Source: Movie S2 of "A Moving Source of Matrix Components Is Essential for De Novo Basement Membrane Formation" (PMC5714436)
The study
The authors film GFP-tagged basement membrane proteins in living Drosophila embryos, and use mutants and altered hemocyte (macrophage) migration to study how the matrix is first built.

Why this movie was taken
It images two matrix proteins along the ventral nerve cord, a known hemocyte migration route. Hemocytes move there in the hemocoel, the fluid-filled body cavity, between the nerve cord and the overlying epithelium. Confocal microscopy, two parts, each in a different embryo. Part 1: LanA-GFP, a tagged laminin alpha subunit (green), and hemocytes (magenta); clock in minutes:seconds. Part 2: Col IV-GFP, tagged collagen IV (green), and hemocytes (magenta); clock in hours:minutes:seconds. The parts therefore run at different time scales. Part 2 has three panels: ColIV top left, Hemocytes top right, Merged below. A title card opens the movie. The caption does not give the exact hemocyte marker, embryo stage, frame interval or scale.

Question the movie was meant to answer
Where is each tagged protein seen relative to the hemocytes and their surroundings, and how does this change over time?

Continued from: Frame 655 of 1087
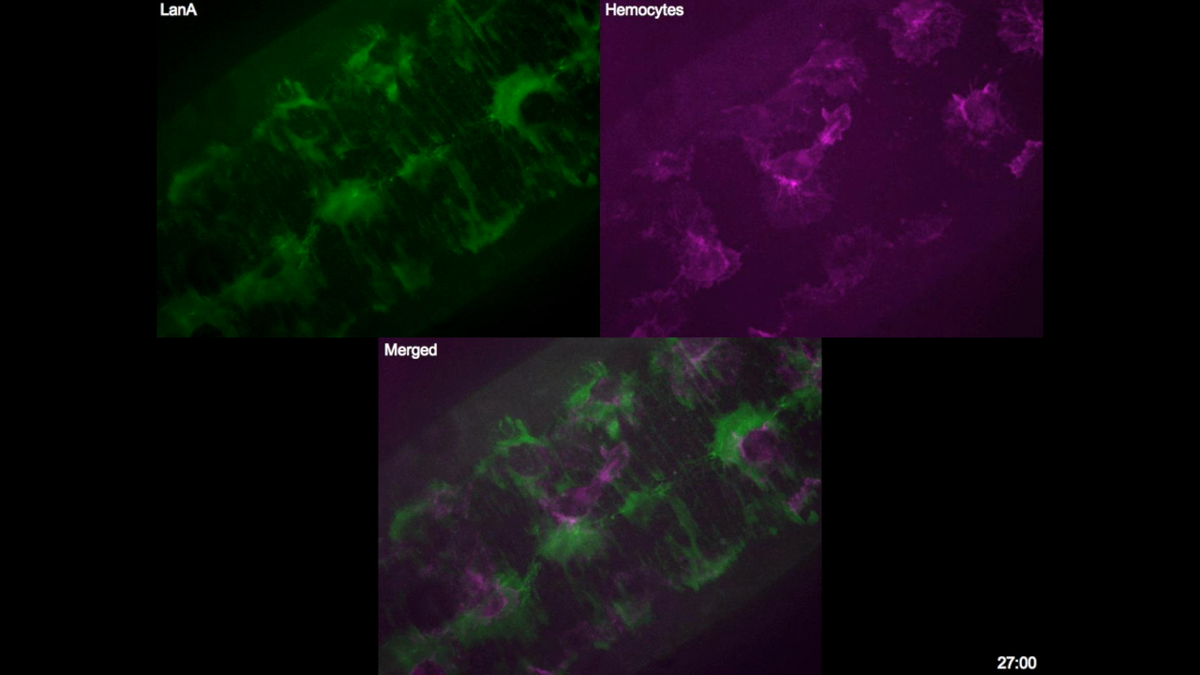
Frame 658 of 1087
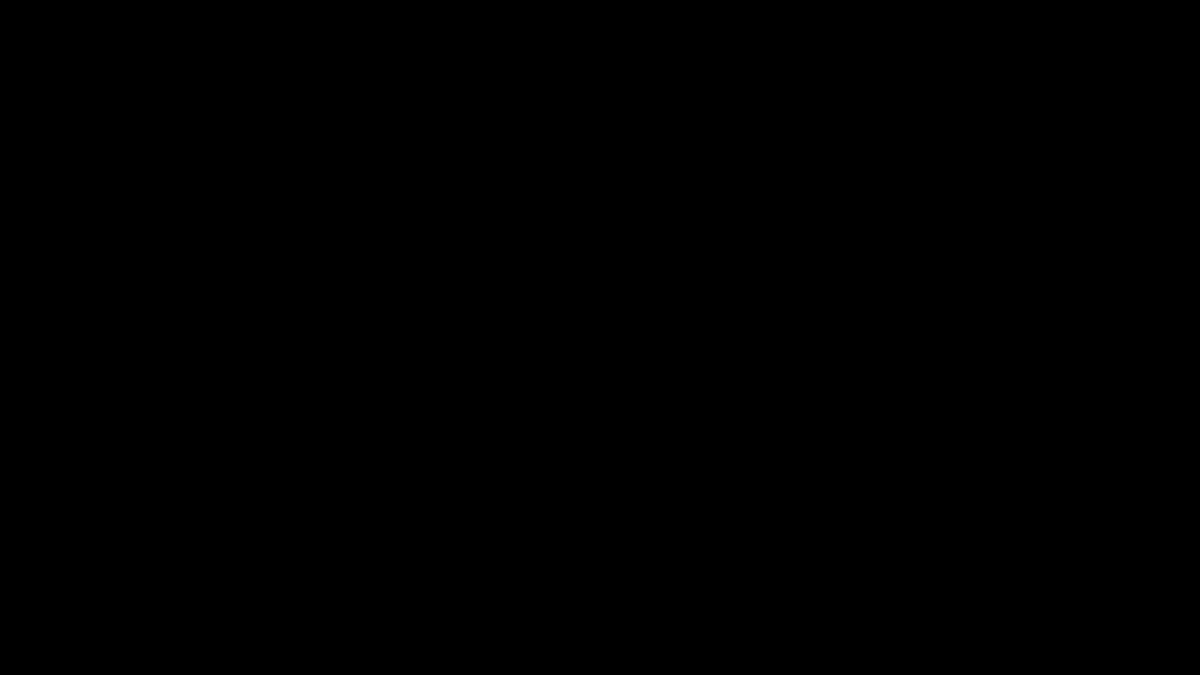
The embryo drops out of view after 27:00, most likely because the laminin part has ended, so the blackout says nothing about the hemocytes or LanA-GFP.

The laminin part leaves a limited conclusion. Hemocytes repeatedly displaced an extracellular, apparently soluble laminin pool and left no single bright trail, while fine streaks across the nerve cord became denser and better aligned, then persisted, probably on tissue surfaces. A shared fluid supply fits the pools, but thin deposition by passing cells remains possible for the streaks, and so does ordering of existing laminin as the cord shortened. The source of the laminin remains unresolved.

Collagen IV, if it comes next on its hours-long clock, can test slow accumulation. From other work, hemocytes are a major embryonic source of collagen IV, so Col IV-GFP inside them would be expected as secretory cargo. The informative signal will be outside the cells: a broad, even rise would suggest a soluble supply, whereas persistent tracks matching hemocyte paths would suggest local deposition.

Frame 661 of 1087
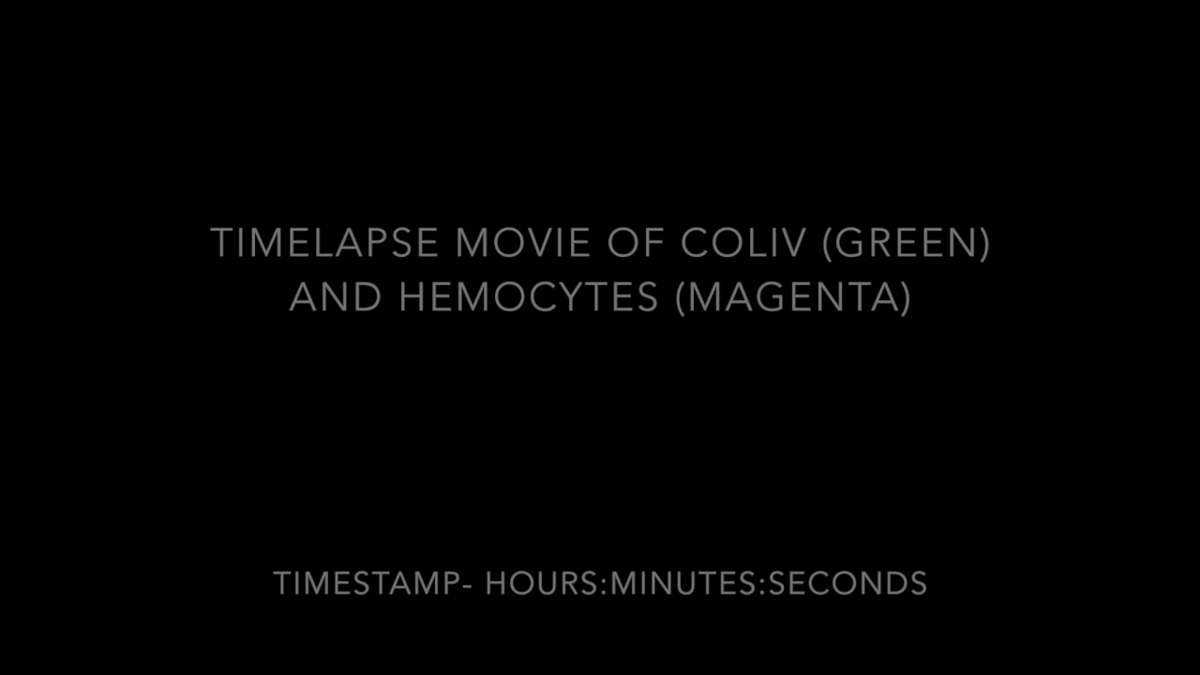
The embryo is still out of view; the card for the collagen IV part fades in, confirming that the blackout ended the laminin part and adding nothing yet about hemocytes or matrix.

Collagen IV should test a later step than laminin. From other work, it is generally recruited onto a laminin scaffold, then crosslinks into a stable network, so its surface signal would be expected to persist and accumulate rather than come and go like the laminin pool. On an hours-long clock, individual hemocyte paths may be sampled too coarsely to follow, but a gradual build-up on the nerve cord or epithelium could show. Because this is a different embryo, its Col IV-GFP brightness cannot be compared directly with LanA-GFP. A rise over time would also not by itself separate faster secretion by hemocytes from better retention on tissue surfaces.

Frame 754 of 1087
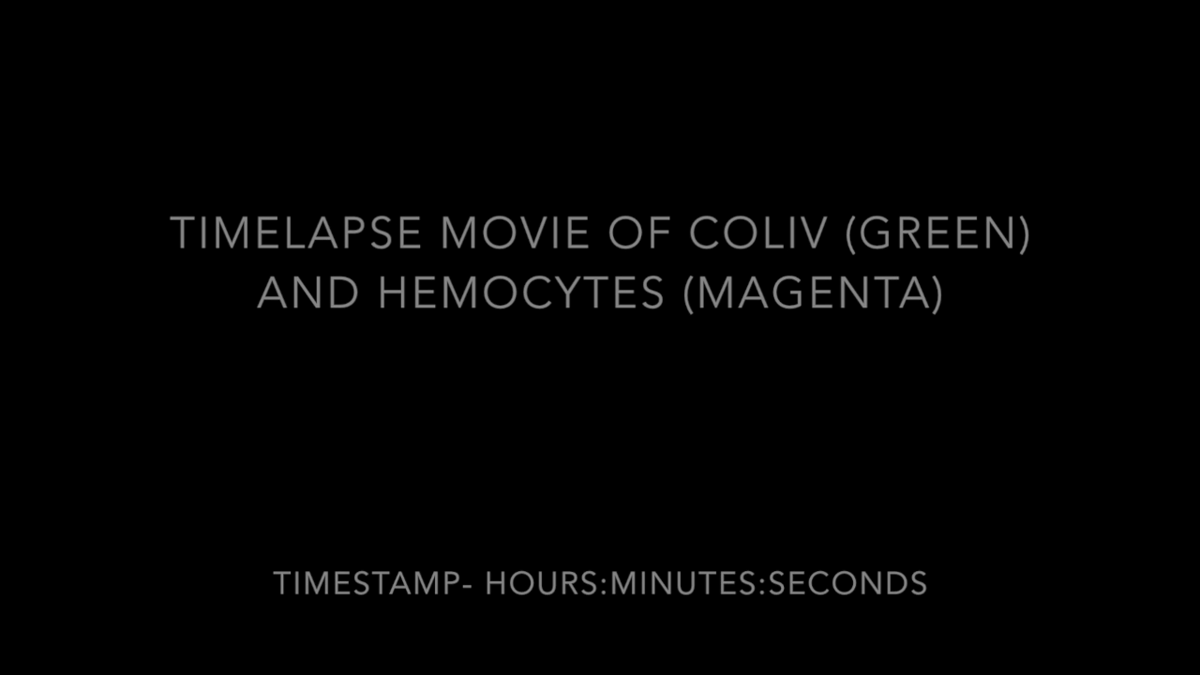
The embryo is still hidden while the collagen IV card runs and starts to fade, so this interval shows nothing about hemocytes or Col IV-GFP, and the conclusions from the laminin part stand unchanged.

One caution applies to an hours-long record. From other work, the ventral nerve cord shortens as it condenses in later embryos, a process that itself needs hemocytes and collagen IV. If this embryo is filmed through that stage, surface-bound collagen could be drawn together or shifted as the tissue contracts, so a local brightening would not necessarily mean new deposition. Added matrix would be better supported by signal that rises widely over the nerve cord or epithelium and stays there after hemocytes move on. The separate Col IV and hemocyte panels should help distinguish such a film from cargo inside the cells.

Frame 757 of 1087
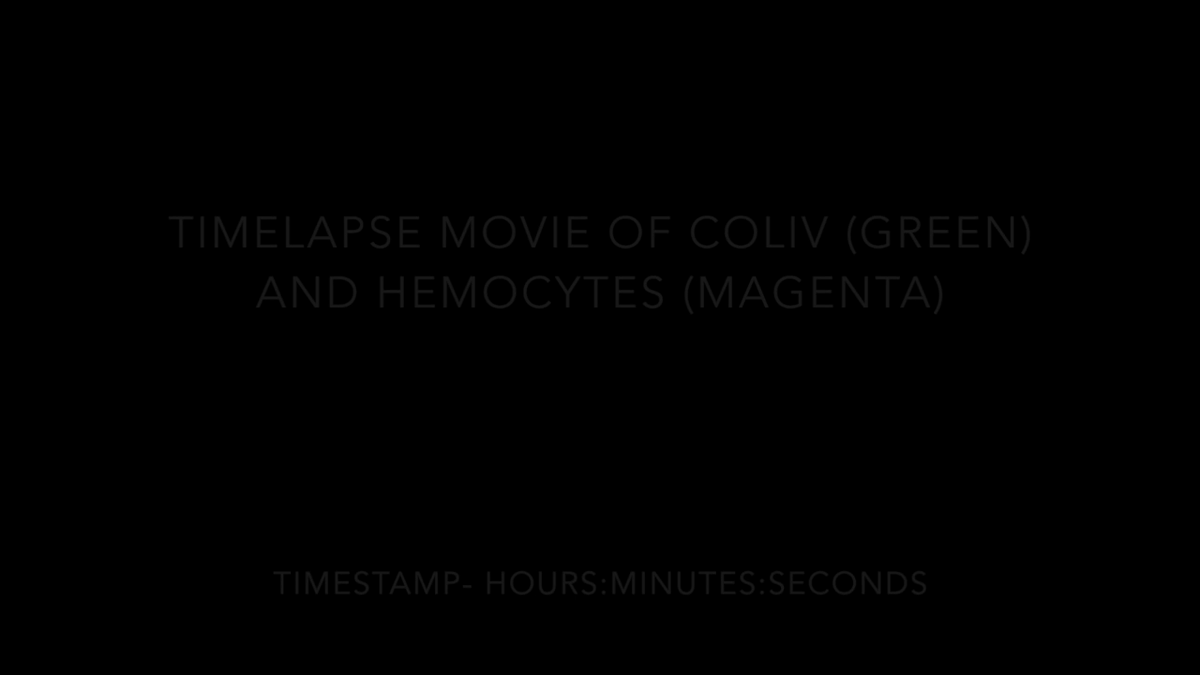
The second embryo is still hidden: the collagen IV card fades almost to black, so neither hemocytes nor Col IV-GFP can be assessed, and the fading reports nothing about the tissue. Whether collagen IV shares the pooled, cell-displaced behaviour seen for laminin, or instead builds up on surfaces or along hemocyte paths, remains open.

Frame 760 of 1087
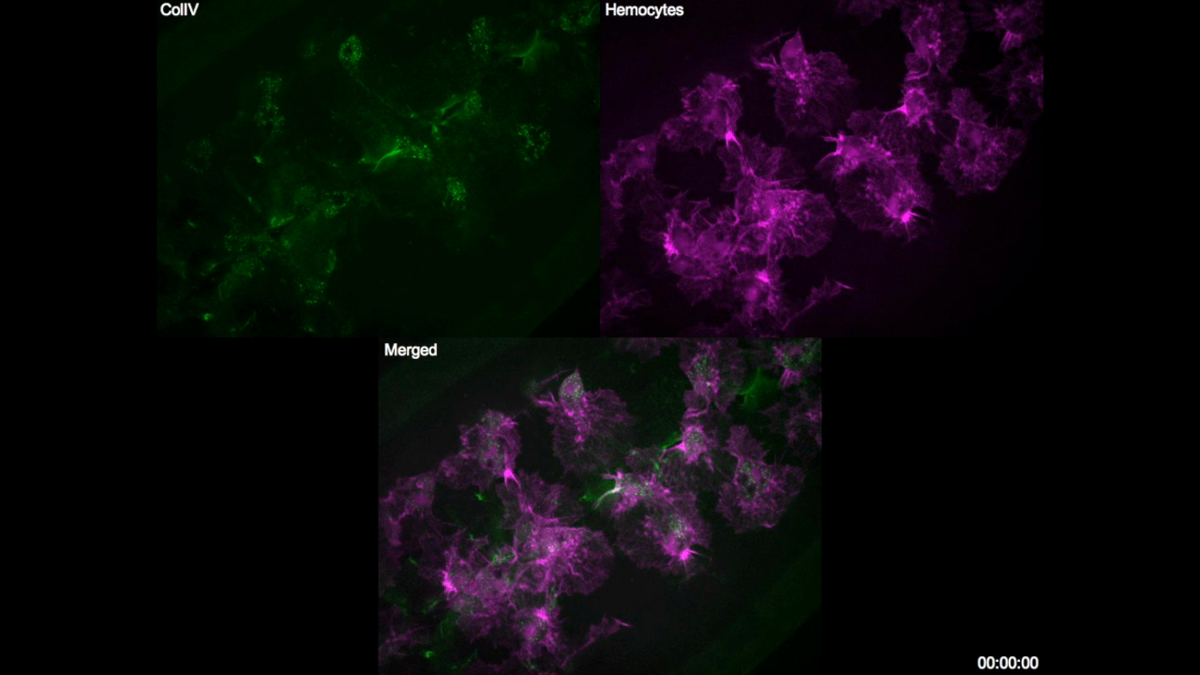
Collagen IV differs from laminin at the outset: much of its brightest signal lies inside hemocytes. Col IV-GFP forms fine puncta clustered in the thick cell bodies, in several cells circling a dark centre that is probably the nucleus, while the broad, thin lamellae hold few. This fits collagen moving through the ER, Golgi and secretory vesicles of producing cells, although engulfed matrix could also look punctate.

Some Col IV-GFP is already outside. A star-shaped patch with concave edges lies between hemocytes where their own signal is weak, and further streaks and patches recur along the midline. These probably mark channels through the nerve cord, where another movie of this study labels collagen IV. The soft part of each patch could be soluble collagen in the channel fluid; the sharp streaks could be collagen bound to its walls or bound fibrils, one of them coinciding with a hemocyte's spiky edge.

The open flanks show mostly faint, diffuse signal, but a thin thread runs from the midline to a hemocyte on one flank, perhaps bound fibre or collagen along a cell process. The clock reads 00:00:00 and nothing has moved, so this is the baseline for any later surface build-up.

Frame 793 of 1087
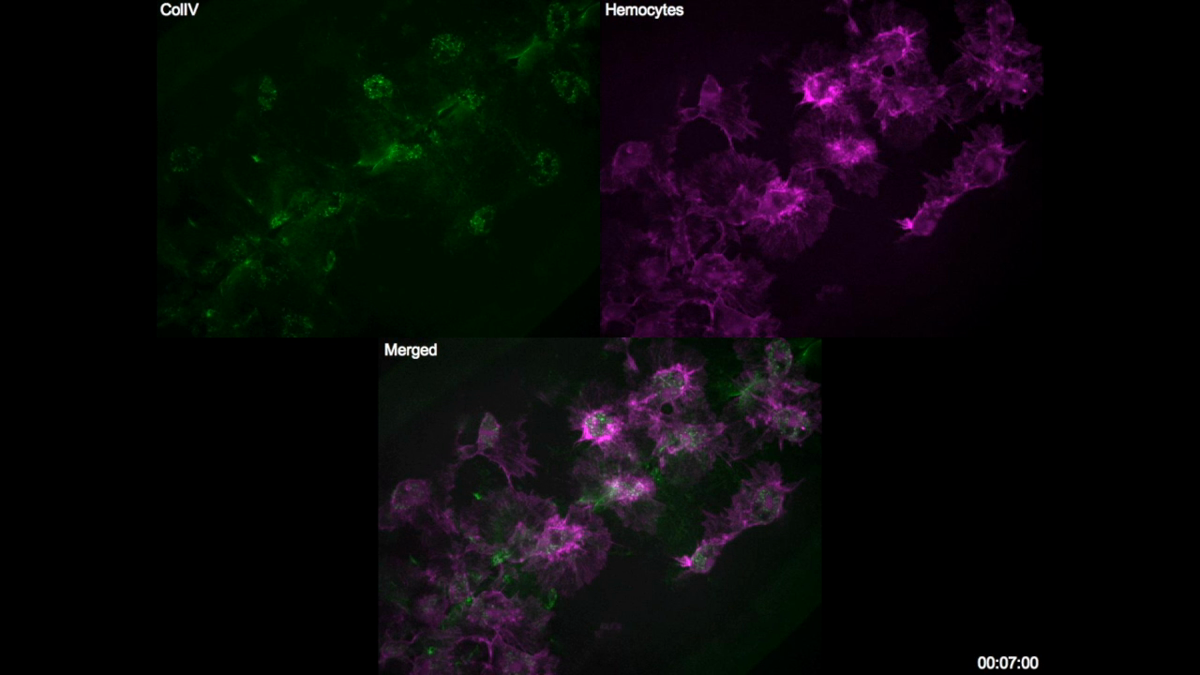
Hemocytes carry their collagen IV with them as they disperse, so the Col IV-GFP puncta behave as intracellular cargo. One ring of puncta shifts inward over seven minutes with its host cell, and clusters stay in thick cell bodies while lamellae spread and retract. Secretory compartments remain the likeliest identity, but engulfed matrix would move the same way.

Extracellular collagen stays behind. The star-shaped patch keeps its site while its arms reshape as hemocytes shift around it, resembling laminin's moulded pools. The midline streak also persists after the spiky hemocyte edge overlapping it has gone, which favours surface-bound collagen.

Between 04:00 and 05:00 a flank hemocyte pulls away from its neighbour and compacts, then by 07:00 sits in a chain with another cell farther out. Its vacated ground shows no bright trail. The outer cell, however, has a faint, straight Col IV thread reaching back toward the midline by 06:00, which could be deposited behind it, drawn out by it, or an older fibre uncovered as it left.

Despite the hours format, the clock advances slowly enough to follow individual hemocytes.

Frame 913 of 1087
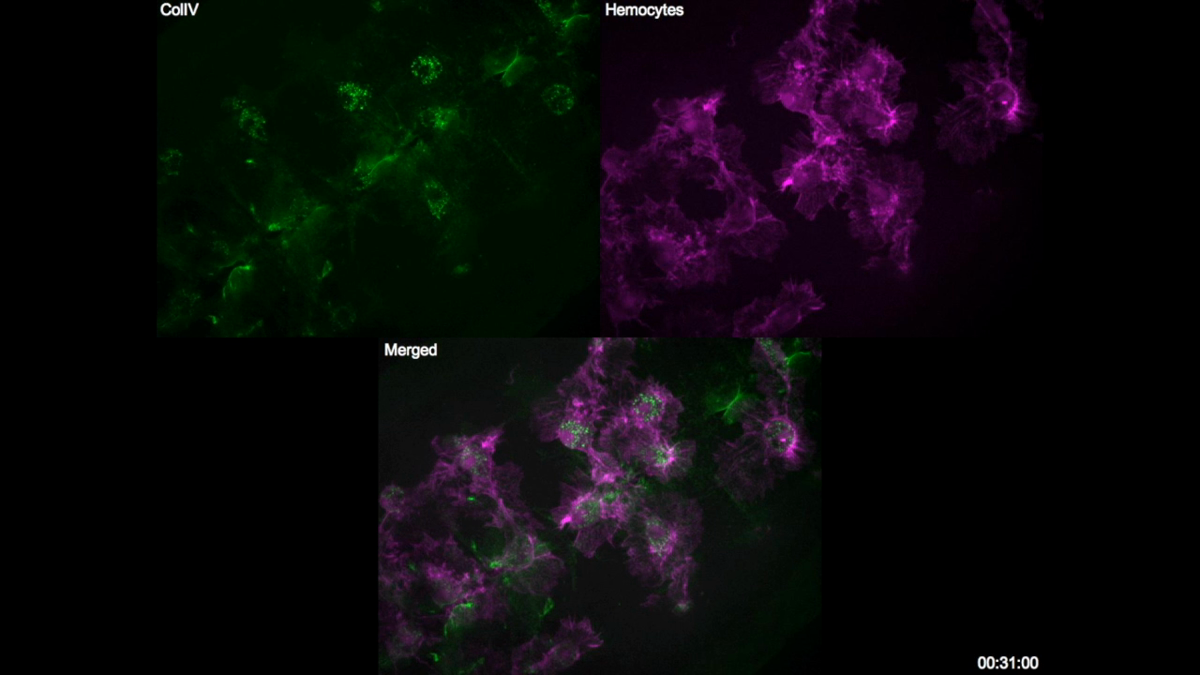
Hemocytes keep regrouping over 24 minutes while extracellular collagen IV keeps its pattern on the nerve cord, separating matrix from cargo more clearly. Col IV-GFP puncta still ring the dark centres of thick cell bodies and move with them. In contrast, a bright speck beside the midline and the main midline streaks keep their arrangement as hemocytes cover and leave them, drifting only slightly as the cord shortens by about 4%.

The star-shaped patch persists even when hemocytes retreat from much of its border around 15:00. A sharp streak is clear within it from 11:00 and still there at 31:00, now slightly forked, while the haze around it changes outline, as expected of soluble collagen around a bound strand in a channel. Its cell-free signal rises above tissue background by about a third, an early sign of accumulation.

On one flank the thin Col IV thread stays put: it is seen with no cell over it at 11:00 to 15:00, hemocytes move along it and reach its outer end by 24:00, and it remains at 29:00 to 31:00. A bound fibre fits best, though whether a hemocyte laid it is unknown. Puncta in the cells also brighten modestly.

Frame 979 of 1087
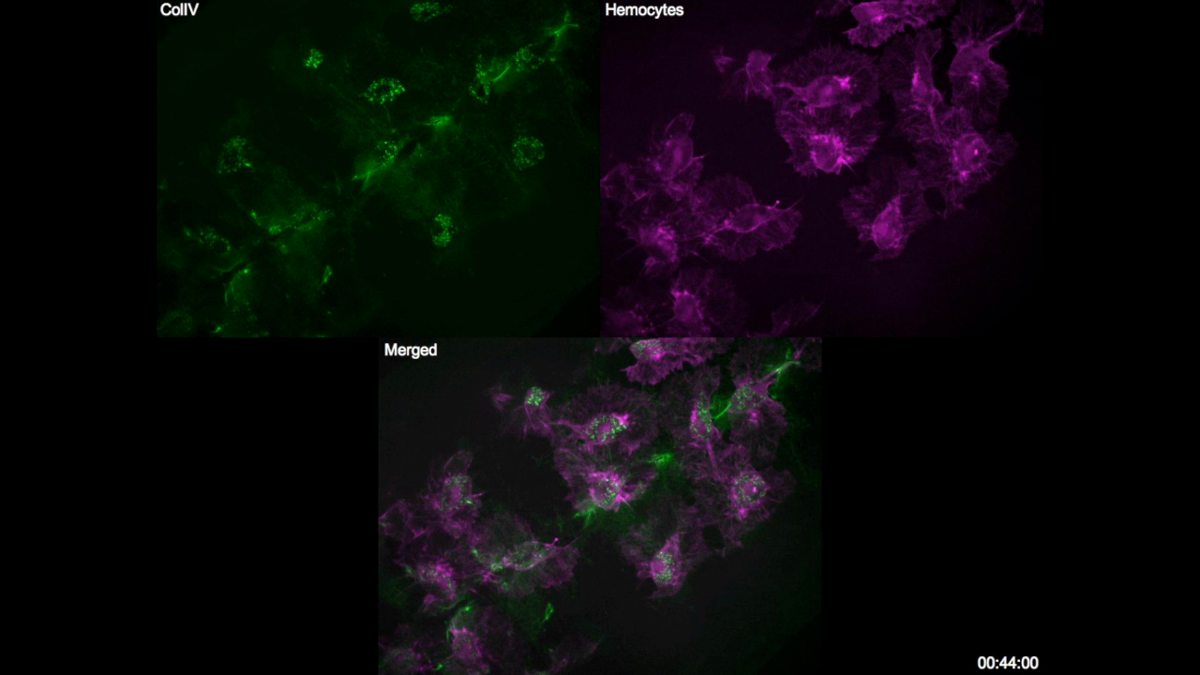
Hemocytes now crowd onto the site of the star-shaped collagen IV patch, a useful test of what it contains. As their thick bodies close in by 42:00 to 44:00, most of the surrounding Col IV-GFP haze disappears, but a sharp streak remains between them. That supports displaceable, soluble collagen around a bound strand at the mouth of a nerve cord channel.

Farther along the midline, the reverse occurs. The compact hemocyte cluster at 31:00 loosens, and extracellular Col IV-GFP becomes visible in the gap by 39:00 to 44:00. Fluid filling that gap, or uncovering of existing matrix, explains its sudden return, but the patch is now brighter than when it last lay uncovered at about 15:00 to 20:00, so collagen has probably also been added.

At 42:00 a hemocyte extends spikes toward a midline streak, and by 44:00 another's process lies along a second strand; they may be gripping bound matrix, but pulling is not shown. Puncta still move with cell bodies and keep brightening. Fine threads persist across the flanks, though no bright trail follows any one cell.

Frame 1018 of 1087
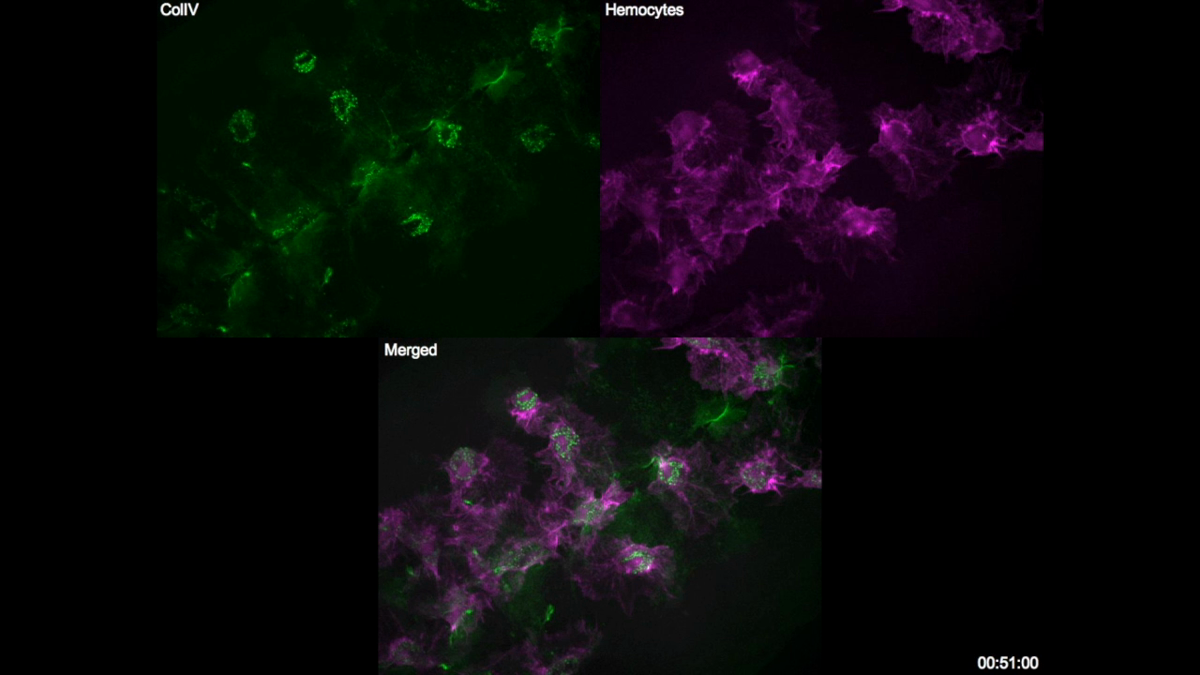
Hemocytes now provide the return half of the displacement test. The two cells flanking the star-shaped patch separate by 47:00, and diffuse Col IV-GFP broadens again around the sharp streak, which keeps its place on the nerve cord through 51:00. This reversal strengthens the view that soluble collagen refills space vacated by cell bodies, while the streak is bound collagen at the channel.

Farther along the midline, hemocytes converge by 47:00 and line up. A narrow cable-like process joins two of them at 48:00 to 50:00, and by 51:00 the outer cell has pulled free. In other work, colliding fly hemocytes couple their actin networks across the contact and then repel (PMC4398973); that probably happens here, although the marker's identity is not given.

Puncta still ring cell centres and travel with them. A small extracellular deposit beside the midline also keeps its place on the cord. The fine threads across the flanks persist without a new bright trail, and extracellular signal changes little over these seven minutes.

